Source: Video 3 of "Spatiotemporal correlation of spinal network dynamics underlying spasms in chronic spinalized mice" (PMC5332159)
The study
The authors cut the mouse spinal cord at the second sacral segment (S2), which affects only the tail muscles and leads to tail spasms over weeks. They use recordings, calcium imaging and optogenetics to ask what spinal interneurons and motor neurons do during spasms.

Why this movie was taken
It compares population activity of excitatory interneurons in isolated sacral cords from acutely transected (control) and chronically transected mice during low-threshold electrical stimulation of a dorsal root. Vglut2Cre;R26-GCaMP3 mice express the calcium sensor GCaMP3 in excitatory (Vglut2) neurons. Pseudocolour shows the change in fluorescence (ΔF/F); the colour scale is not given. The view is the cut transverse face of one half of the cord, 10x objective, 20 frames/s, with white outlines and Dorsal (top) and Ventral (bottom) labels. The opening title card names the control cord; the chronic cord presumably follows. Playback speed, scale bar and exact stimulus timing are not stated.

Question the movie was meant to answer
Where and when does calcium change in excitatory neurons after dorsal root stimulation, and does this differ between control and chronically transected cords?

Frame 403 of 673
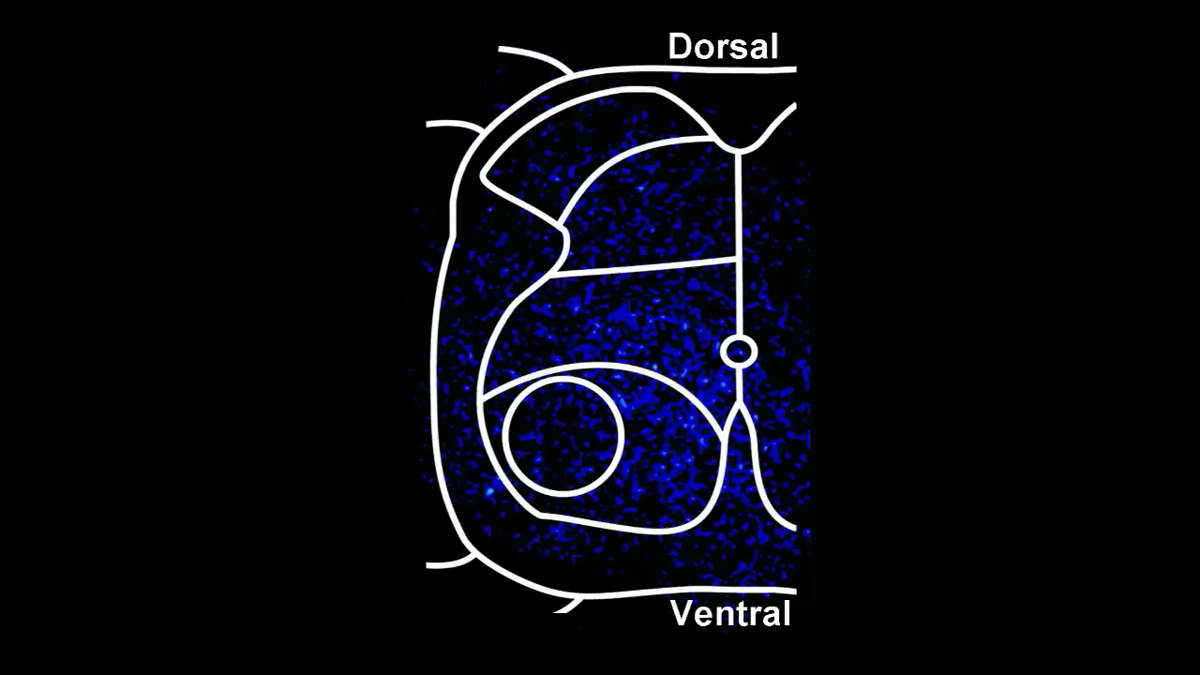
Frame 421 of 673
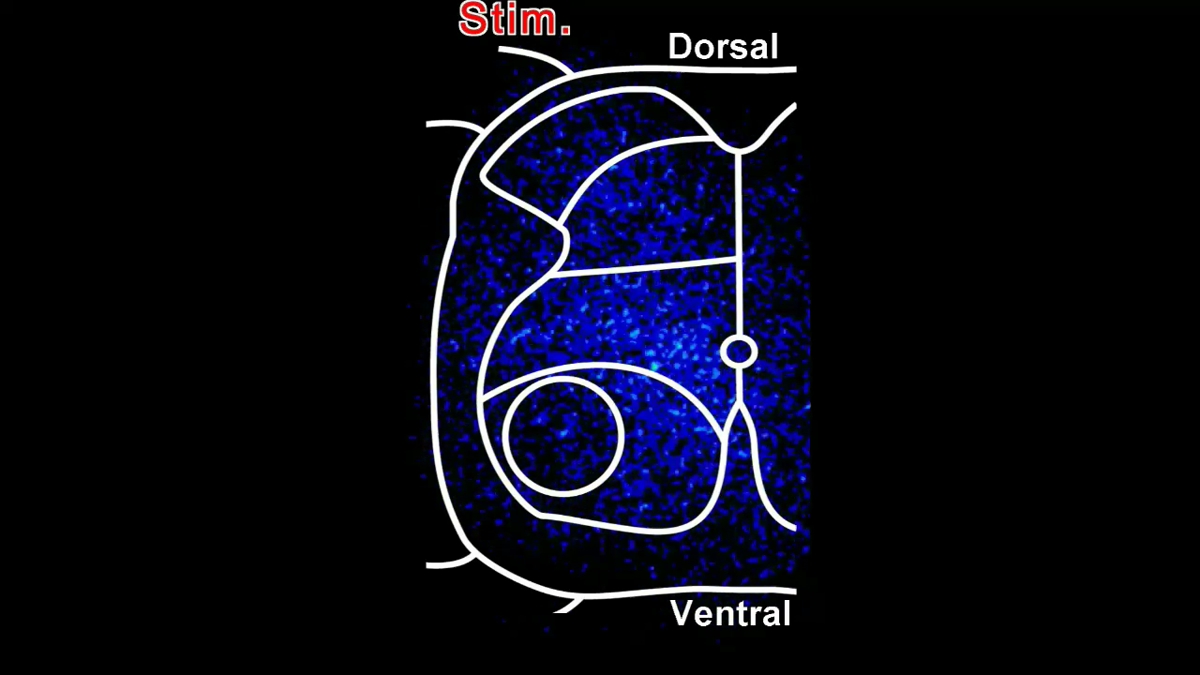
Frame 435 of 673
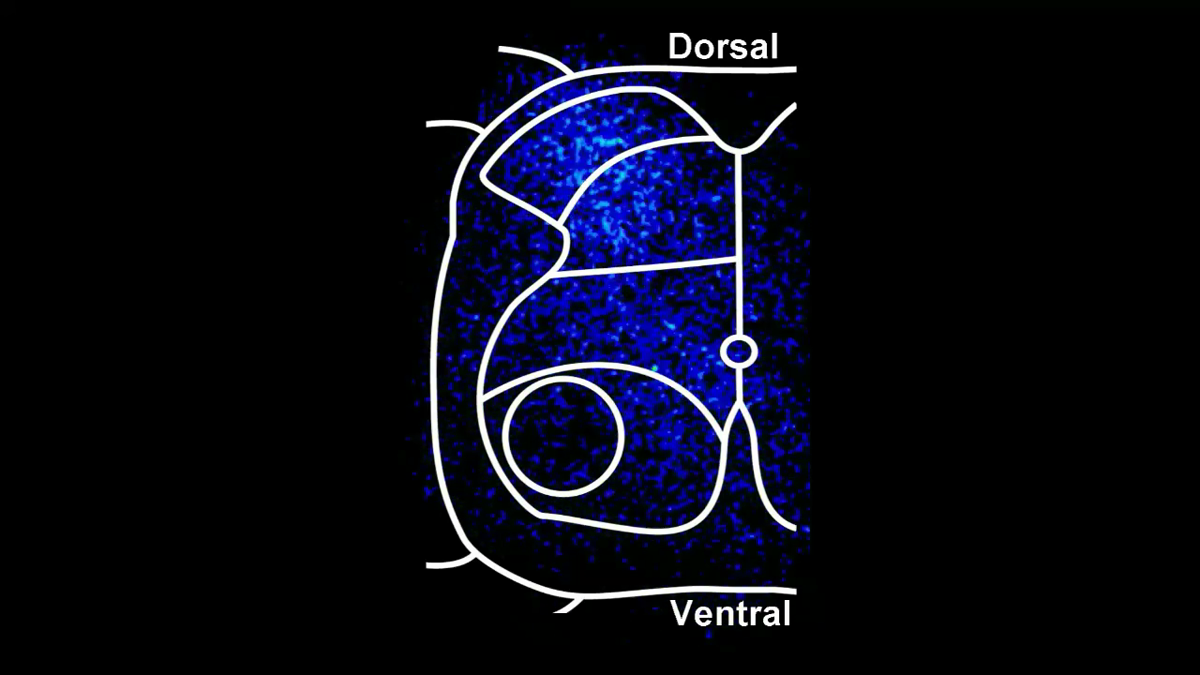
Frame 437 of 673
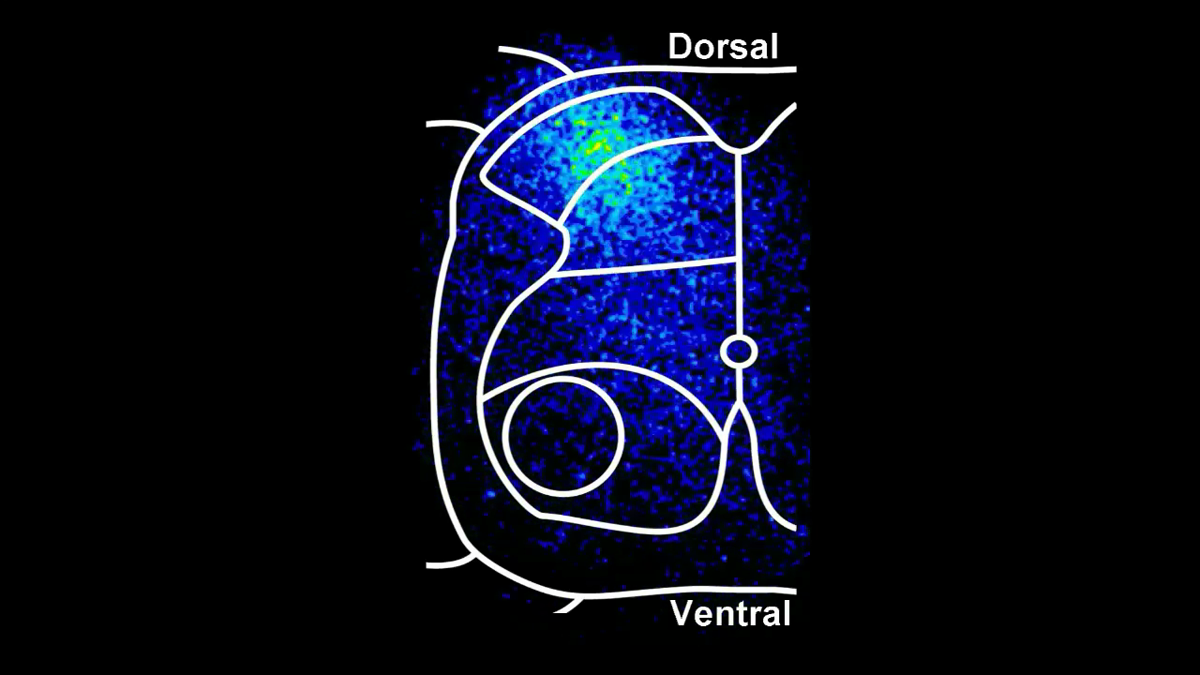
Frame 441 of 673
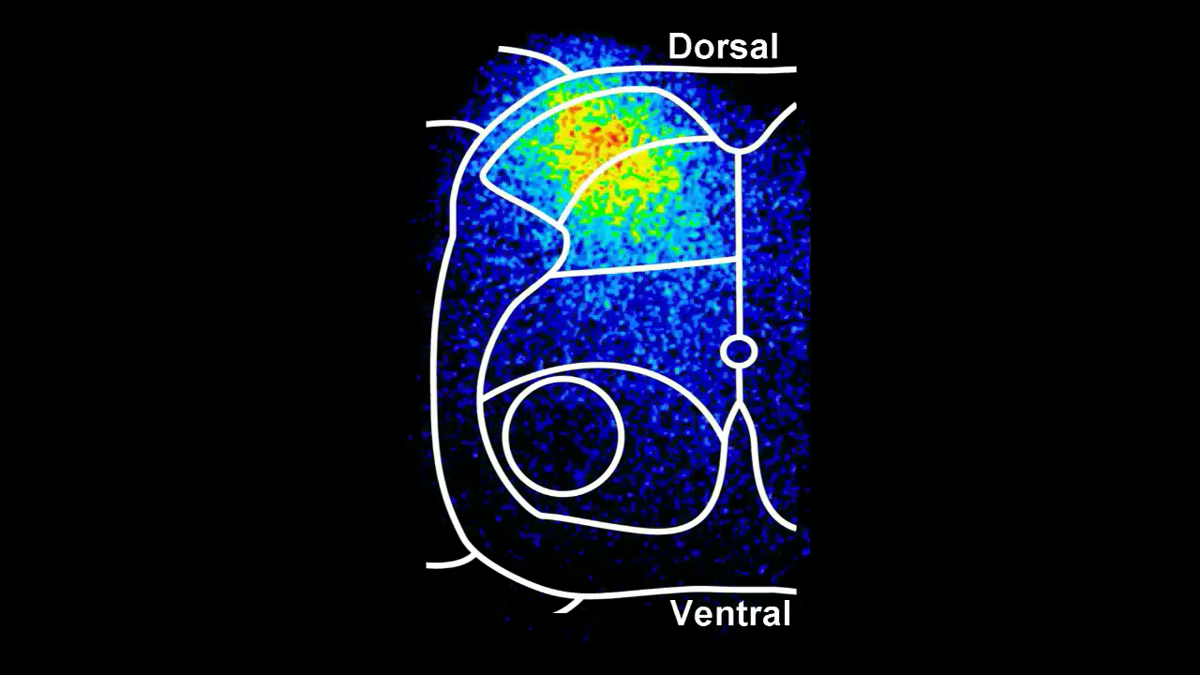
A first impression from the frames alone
Intermediate zone brightens and fades before the dorsal horn surges. Frames: after the marker appears at 413, ΔF/F rises in the intermediate zone from about 417, peaks near 421-423 and weakens before the dorsal signal rises steeply from 433. The control shows no such intermediate phase. If evoked, the deep-to-superficial order is not what simple dorsal-to-ventral relay predicts. Low-threshold proprioceptive and other large afferents are known to project to deep laminae, so a short direct input could precede polysynaptic dorsal recruitment. White matter and tissue across the midline also rise, so a global optical component is mixed in. A spontaneous event before a mistimed marker would look the same.

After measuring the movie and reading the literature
Deep cord glow precedes the dorsal surge
In one filmed injured spinal cord, nerve-root stimulation is followed by a weak glow centred beside the central canal and then by a far larger surge in the dorsal part of the cord; the paper already shows and describes this early deep phase.

What cannot be tested comes first: the movie holds one lesioned and one control trial of excitatory neurons, without stimulus pulses, raw fluorescence or repeats. The claim therefore covers 1 of 1 lesioned trial and 0 of 1 control trial.

In the lesioned cord, with the marker on from 413 to 429, the grey matter beside the central canal is flat to 415, rises at 417, peaks at 421 about threefold above its earlier level, and falls by 431. Ventral white matter stays flat. Lateral white matter and tissue across the midline rise, but subtracting the lateral white-matter trace leaves most of the intermediate rise (0.037 of 0.050, z=8.1; on a threshold-corrected scale z=3.5). The first reader's refutation by global subtraction therefore fails, and the observation stands.

The ordering is less secure. The dorsal horn also begins to brighten at 417, yet after subtraction its superficial rise is marginal (z=2.3) and its deep rise modest (z=4.5). Half-rise times cannot rank depths. The early map resembles the pre-stimulus pattern (r=0.62), although medial intermediate blocks exceed a baseline-matched prediction in 16 of 18 cases. The large surge then starts in the dorsal horn at 433, while the deep glow is fading, and deeper tissue follows from 437. I see no upward front.

The likeliest reading is a weak evoked response strongest in the medial intermediate zone, then a delayed dorsal surge. That it is neuronal, and driven by afferents, is inferred. Direct large-afferent input is plausible, since intermediate excitatory neurons can receive proprioceptive input, but it is untested here. Stimulus locking is also unproven: measured in marker lengths, the dorsal peak and third wave come later in the movie than in Fig 4D.

The paper already has the event. It describes a second wave that "appeared in the ventro-medial horn of the spinal cord and spread to the dorsal horn" in all five chronic cords, and the 2.5 s panel of Fig 4D shows the medial glow. Example cells in Fig 5A have a small stimulus bump before a larger wave; the acute raster in Fig 5B shows deep cells active during stimulation, so the control difference holds for this population movie only.

Inhibitory neurons (Video 4) light dorsally first, as did chick embryo cord after a dorsal root stimulus. What remains is a mild disagreement over spread, from one trial. Verdict: real, probably evoked, already in the source paper.

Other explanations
1. Display threshold exaggerating IZ over other regions. For: similar raw probit shift in IZ (1.23-1.36) and dorsal horn (1.22-1.23); r=0.62 with pre-stimulus map. Against: IZ exceeds a baseline-matched prediction in 16 of 18 blocks. About 35% as a contributor, 10% as the whole story.
2. Global light change, scatter or motion. For: lateral white matter and midline tissue rise. Against: IZ survives subtraction; ventral white matter flat. About 8% as the whole story; some scatter is likely. Motion was not measured.
3. Spontaneous event before a mistimed marker. For: single trial, timing mismatch with Fig 4D. Against: late lesioned frames (from 600) hold no IZ event; Fig 4D shows a bump within the stimulus bar. About 12%.
4. Direct large-afferent input to deep laminae preceding dorsal recruitment. For: intermediate excitatory neurons can receive proprioceptive input; the authors suggest stronger proprioceptive drive after injury. Against: frame rate cannot separate synaptic delays, and no order is resolved at 417-419. Possible, untested; about 35%.
5. A ventro-medial wave travelling to the dorsal horn (the paper's wording). For: IZ leads the surge. Against in this trial: no upward front, and IZ is fading when the dorsal horn ignites at 433. Scatter from the bright surge could hide a front. About 20%.
Rivals 1, 4 and 5 can coexist with the best explanation.

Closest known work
Nearest: PMC5332159 (source, opened): the same event, pictured and described. What is left: only that in this trial no upward spread is visible and the surge starts in the dorsal horn.
PMC1855078 (opened at passages): chick embryo slices; a dorsal root stimulus evoked dorsal-then-ventral optical signals, with ventral-first order in later cycles and spontaneous episodes. Embryonic, millisecond imaging, no injury.
PMC13557640 (opened at passages): review citing Lin et al. 2019 (original not opened); V3 excitatory neurons receive sensory input and can initiate spasms after sacral transection. No map of this early phase in the passages read.
PMC11055654 (opened at passages): proprioceptive input to excitatory neurons of laminae V-VII; uninjured thoracolumbar cord, patch clamp.

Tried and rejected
Global brightening as sole cause: rejected (IZ survives white-matter subtraction, ventral white matter flat). My earlier claim of a clear simultaneous dorsal start: weakened, because most of the superficial rise goes with subtraction. Duplicated frames: none in the lesioned part, but the control part repeats frames before about 133, so playback is uneven and I give no times in seconds. Upward propagation: looked for, not found; the same bands do detect deeper tissue lagging in the surge. Spontaneous IZ transients from frame 600 on: none. Depth order in inhibitory neurons: dorsal first. Literature for the same phase elsewhere: none found besides the source.

